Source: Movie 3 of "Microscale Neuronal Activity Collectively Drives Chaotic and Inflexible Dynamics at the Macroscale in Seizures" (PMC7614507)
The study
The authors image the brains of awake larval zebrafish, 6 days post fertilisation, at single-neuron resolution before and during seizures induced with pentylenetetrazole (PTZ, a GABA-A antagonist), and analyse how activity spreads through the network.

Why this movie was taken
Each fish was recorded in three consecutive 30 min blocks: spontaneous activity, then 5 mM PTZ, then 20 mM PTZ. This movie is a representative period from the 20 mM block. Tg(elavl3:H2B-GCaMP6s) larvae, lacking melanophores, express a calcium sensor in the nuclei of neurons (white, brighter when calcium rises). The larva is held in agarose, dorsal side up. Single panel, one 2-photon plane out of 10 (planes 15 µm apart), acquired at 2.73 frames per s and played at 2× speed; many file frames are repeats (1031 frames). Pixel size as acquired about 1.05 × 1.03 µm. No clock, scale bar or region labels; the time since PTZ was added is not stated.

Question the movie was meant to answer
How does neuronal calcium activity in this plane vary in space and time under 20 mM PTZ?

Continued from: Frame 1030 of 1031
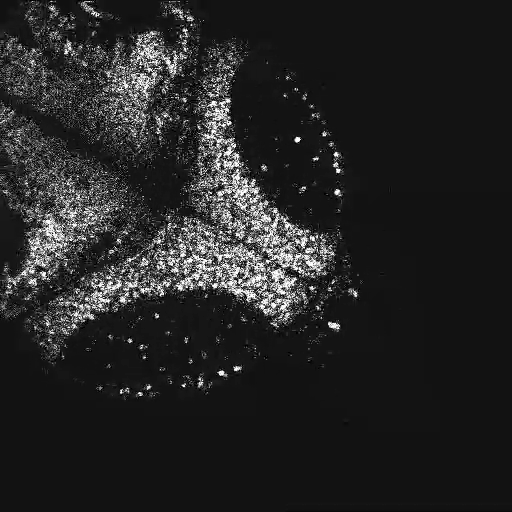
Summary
Under 20 mM PTZ this plane shows recurrent, synchronous discharges. GABA-A inhibition normally limits how many neurons excitation can recruit; with it weakened, both presumed cerebellar lobes fire together again and again, and the tectum joins. No frame repeats its neighbour, so the 1031 frames are taken as single acquisitions, about 378 s in all. In that time the lobes rise about 49 times, typically every 7 s (mostly 5 to 10 s). Each rise takes about 2 s; in the isolated bursts the decay has a time constant near 4 s, close to that of single neurons in the recordings without strong seizures, so it is what nuclear GCaMP6s reports after a brief burst.

Two lulls of about 20 s (frames 25–79 and 393–453) interrupt the series. The tectum stays raised from about frame 304 to 385, then quietens. At frames 615–617 the brain shifts slightly and lastingly in depth or tilt. In the last third, discharges become sparser and some tectal responses larger, with the largest rise after frame 985.

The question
Calcium varies mainly as shared bursts. In space, the left and right lobes rise together (correlation 0.99), by roughly 40–50% above their level just before; the cell rows beside the tectum follow them. In the tectum more than 90% of the sampled nuclei rise with the bursts, but by only about 12%, a lower bound because bright nuclei reach the top of the display range. In time, the pattern is a sawtooth of fast rises and slow falls, with a tectal level that also drifts independently.

Movement is not the main cause. The same nuclei occupy the same places at the lows and peaks, and the tectal cell pattern changes much less with a burst than after the real shift at frame 615. Only about seven onsets (including frames 81, 303 and 389) come with a brief jolt of about 1 µm, and small depth changes may add to those. In recordings of what appears to be the same fish, the same criterion that finds 29 of the largest bursts here finds none in about 290 s of spontaneous activity and one in about 220 s at 5 mM PTZ. This fits other work in which high PTZ doses give regularly paced peaks that are synchronous across tectum, cerebellum and medulla (PMC5465210). No travelling front or leading region is resolved. Elsewhere, faster imaging showed seizures spreading from anterior to posterior brain (PMC6424556); one image every 0.37 s in one plane is probably too slow and too narrow to test that.

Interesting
First, strong tectal responses often follow long pauses (frames 304, 718 and 985). Recovery of excitatory synapses or decay of slow potassium currents could set burst size once inhibition is weak. My confidence is moderate, since there are only a few examples. Relating pause length to recruited fraction over the full 30 min, with field-potential recording, would test it.

Second, the tectum sometimes sustains its own activity. It stays raised for about 30 s after frame 304 without a matching rise in the lobes, and outlasts them after frame 911. I am fairly sure these are calcium changes, because depth-sensitive neuropil neurons stayed constant during the first. Recordings after silencing hindbrain input would show whether the tectum can do this alone.

Third, an elongated structure at the tectal front flares after frames 803 and 911, rising in about 2 s or less and fading over several seconds, with strong tectal activation. It could be one elongated neuron or a row of nuclei with its own threshold. I am confident of the flares, not of its identity. A cell-type marker and a z-stack at rest would settle that.

